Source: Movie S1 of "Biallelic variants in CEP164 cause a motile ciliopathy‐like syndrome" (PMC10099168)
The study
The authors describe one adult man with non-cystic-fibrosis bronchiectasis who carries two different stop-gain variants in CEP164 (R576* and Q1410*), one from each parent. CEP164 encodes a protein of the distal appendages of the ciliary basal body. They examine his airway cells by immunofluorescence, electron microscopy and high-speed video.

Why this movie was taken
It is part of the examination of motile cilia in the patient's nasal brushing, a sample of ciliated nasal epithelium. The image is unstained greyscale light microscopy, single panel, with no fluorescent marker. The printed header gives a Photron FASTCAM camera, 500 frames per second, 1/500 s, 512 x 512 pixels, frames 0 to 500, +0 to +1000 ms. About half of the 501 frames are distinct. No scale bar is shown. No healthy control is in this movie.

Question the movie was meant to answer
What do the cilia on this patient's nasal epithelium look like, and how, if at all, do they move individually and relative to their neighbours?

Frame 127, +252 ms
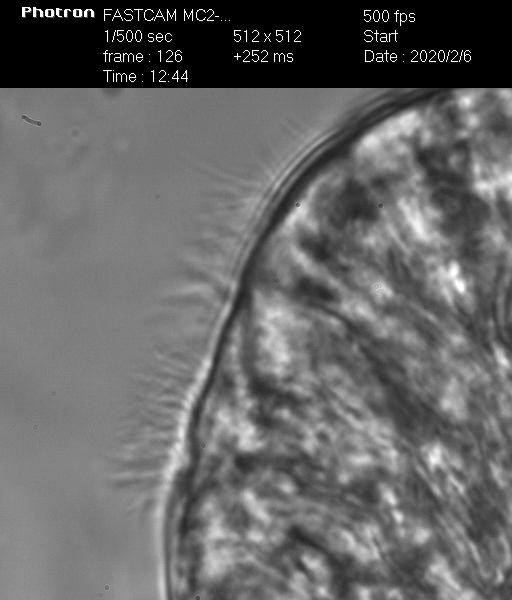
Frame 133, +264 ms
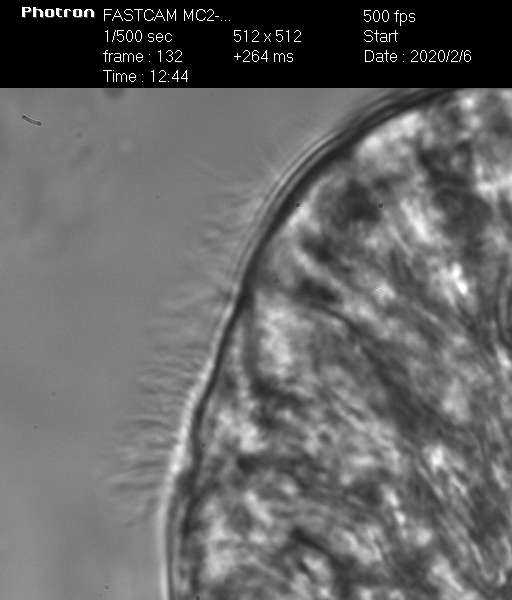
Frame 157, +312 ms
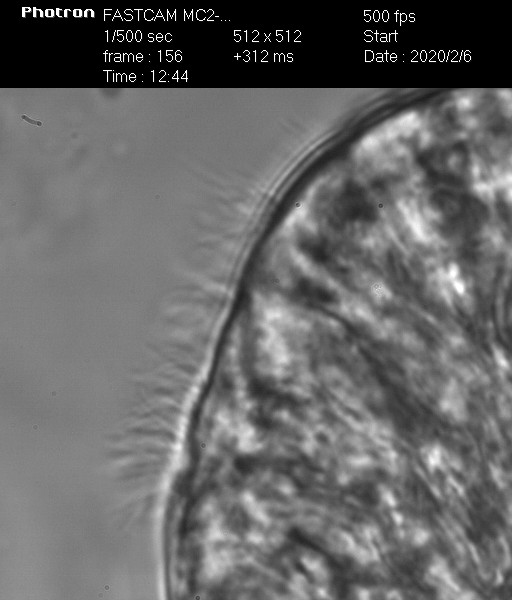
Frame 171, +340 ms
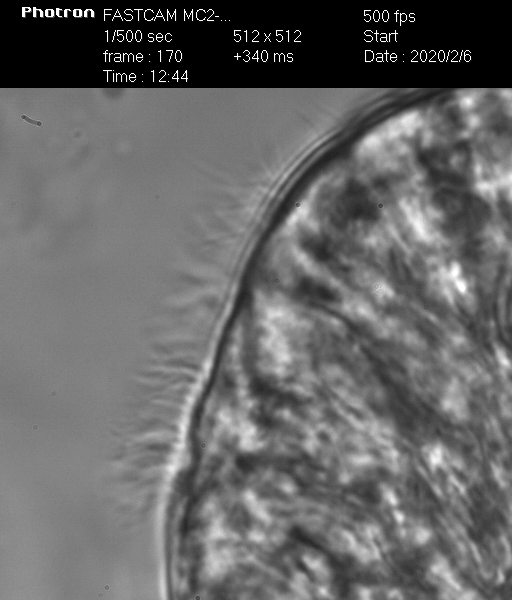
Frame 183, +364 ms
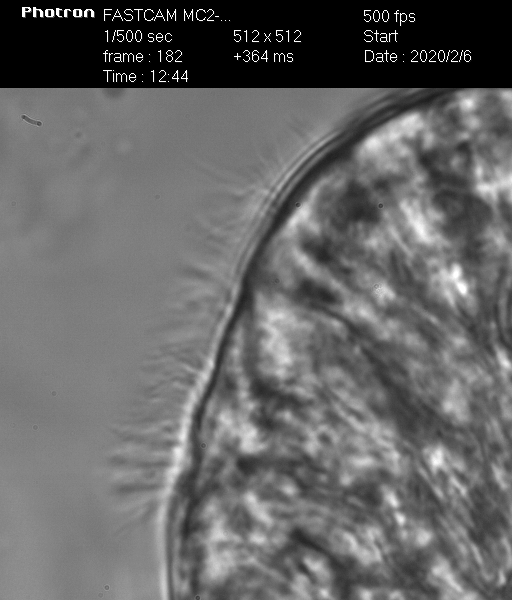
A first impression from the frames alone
Lower shafts repeatedly lead the upper ones: a possible short-range antiplectic order inside a border that shows no long-range wave. The notes treat within-patch delays as loose coupling, but the delay keeps the same sign in every beat where the two halves could be separated. Lower shafts sweep first near 256, 498 (weakly), 652, 724-736 and up to 884 ms. Upper shafts follow near 278, 537, 660, 772 and 892 ms. Only the lag varies, from roughly 8 to 40 ms. The fast sweep points toward the lower border, so a delay running toward the upper curve is opposite to the stroke, which is the definition of antiplectic order. Local metachrony may therefore survive across neighbouring cells while failing to spread. The sweep near 388 ms was nearly joint, with the sequence across patches running the other way, so the rule is not absolute. Five cases is few, and lower-shaft times are less certain than upper ones.

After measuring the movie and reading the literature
Neighbouring cilia with a wandering delay, no wave
In one patch of this patient's nasal cilia the lower shafts clearly sweep before the upper ones in 3 of 8 beats, but the order reverses or is unclear in others, so this one-second film does not show a surviving wave.

The patch does beat asymmetrically: a slow drift toward the upper curve, then a fast sweep toward the lower border, about eight times a second. The question is whether its lower shafts always go first.

They do not. Of eight beats, lower shafts lead at every height measured in three (256, 652 and 760 ms, by roughly 4 to 24 ms). One more (490 ms) agrees but its upper sweep is weak. Two (388 and 870 ms) change sign with height, one (138 ms) is a tie, and the strong beat near 30 ms is reversed by 7 to 12 ms. That beat falls just before the window the first reader quoted. The best lag is zero over the first half second and +14 ms between 250 and 750 ms. Time-shifted data give sign runs as long in 45% or more of trials. In favour of a lead, the mean lag is +4 to +6 ms at all heights and resampling keeps it positive, but the method itself errs by up to about 4 ms. A sign test of the hand-paired beats gives p = 0.07.

An antiplectic wave also needs a delay that grows steadily from cilium to cilium. I first thought the delay was instead a jump between two groups. Tested against synthetic waves at three heights, that jump is clear in only one of eight beats (256 ms), and cilia within each half are not better correlated than cilia across the divide. So neither a wave nor two fixed groups is established. Neighbour lags along the border have mixed signs, and the patch below runs the other way by 8 to 10 ms.

The reading I keep is modest: cilia of similar rate, loosely related, whose delay wanders and happened to favour the lower side for part of one second. The timing is seen. The coupling, the cells involved, overlap in depth and the direction of the effective stroke are untested. Movies S2 and S3 show no clear fast stroke direction, so they cannot confirm or refute the sign, and there is no healthy control.

The authors call these nasal cilia dyskinetic and uncoordinated and, in Figure 1C and the passages read, show stills without phase analysis. Patchy local synchrony is known from zebrafish nose, and tracheal waves in six animal species were mainly symplectic, so antiplectic order would not by itself mark preserved health. The result is ordinary and applies to this one patch.

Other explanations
(1) Local antiplectic order. For: net +4 to +6 ms (about 3-5% of a cycle), bootstrap positive, 3 of 8 beats clear. Against: 1 of 8 reversed, no sign consistency beyond chance, opposite order in the adjacent patch, and no steady gradient in the clearest beat. About 10%.
(2) Two neighbouring cells or clusters with a fixed boundary near y 285-295. For: the 256 ms beat (1 of 8 clear at all heights), a dark seam near y 290. Against: the other beats and the matched-distance correlations. About 25% as a structural detail; it overlaps the best explanation rather than competing with it.
(3) Overlapping cilia at two depths. For: crossing shafts and double troughs at s near 255 (254 and 284 ms), and basal versus tip disagreement in 388 and 870 ms. Untestable in one focal plane. About 15%.
(4) Artefact. No exact repeated frames, no odd-even pattern, shake registered out, synthetic bias up to about 4 ms. The +4 ms mean is close to that limit; the 20 ms lag at 256 is not. About 5%.

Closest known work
Nearest: PMC9940908 (passages opened). Zebrafish nose cilia synchronise only locally, in frequency patches. Same: local relation without global synchrony. Differs: healthy fish with tissue-scale waves; here one patch of one patient.
PMC8827335 (passages opened): tracheal waves in six animal species run with transport (symplectic), disputing the accepted antiplectic picture. Differs: healthy animals, surface view.
PMC7468155 (passages opened): beat onset differs between nearby ciliated cells in mouse trachea.
PMC5747467 (not opened; abstract opening in search): Cep164 knockout mice lose airway multicilia.
PMC10099168: source, opened.
Left as new: only a measured, inconsistent delay in one patch of this patient's border; no new principle.

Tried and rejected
Cross-correlation at five heights, moving windows, bootstrap, circular shifts: small positive mean, mostly not above chance. Synthetic delays: method works. Neighbour lag map: mixed signs. Per-beat slopes: mixed; inside the lower group in the 256 and 652 ms beats the small slope runs with the sweep, in the upper group at 760 ms slightly against it. Step-versus-line: the apparent step was my favoured reading; with synthetic controls and three heights it holds clearly in 1 of 8 beats, so I withdrew it as a general claim. Within-versus-across correlation: does not separate two groups. Movies S2, S3: no signed test possible. Repeated frames and shake: rejected.

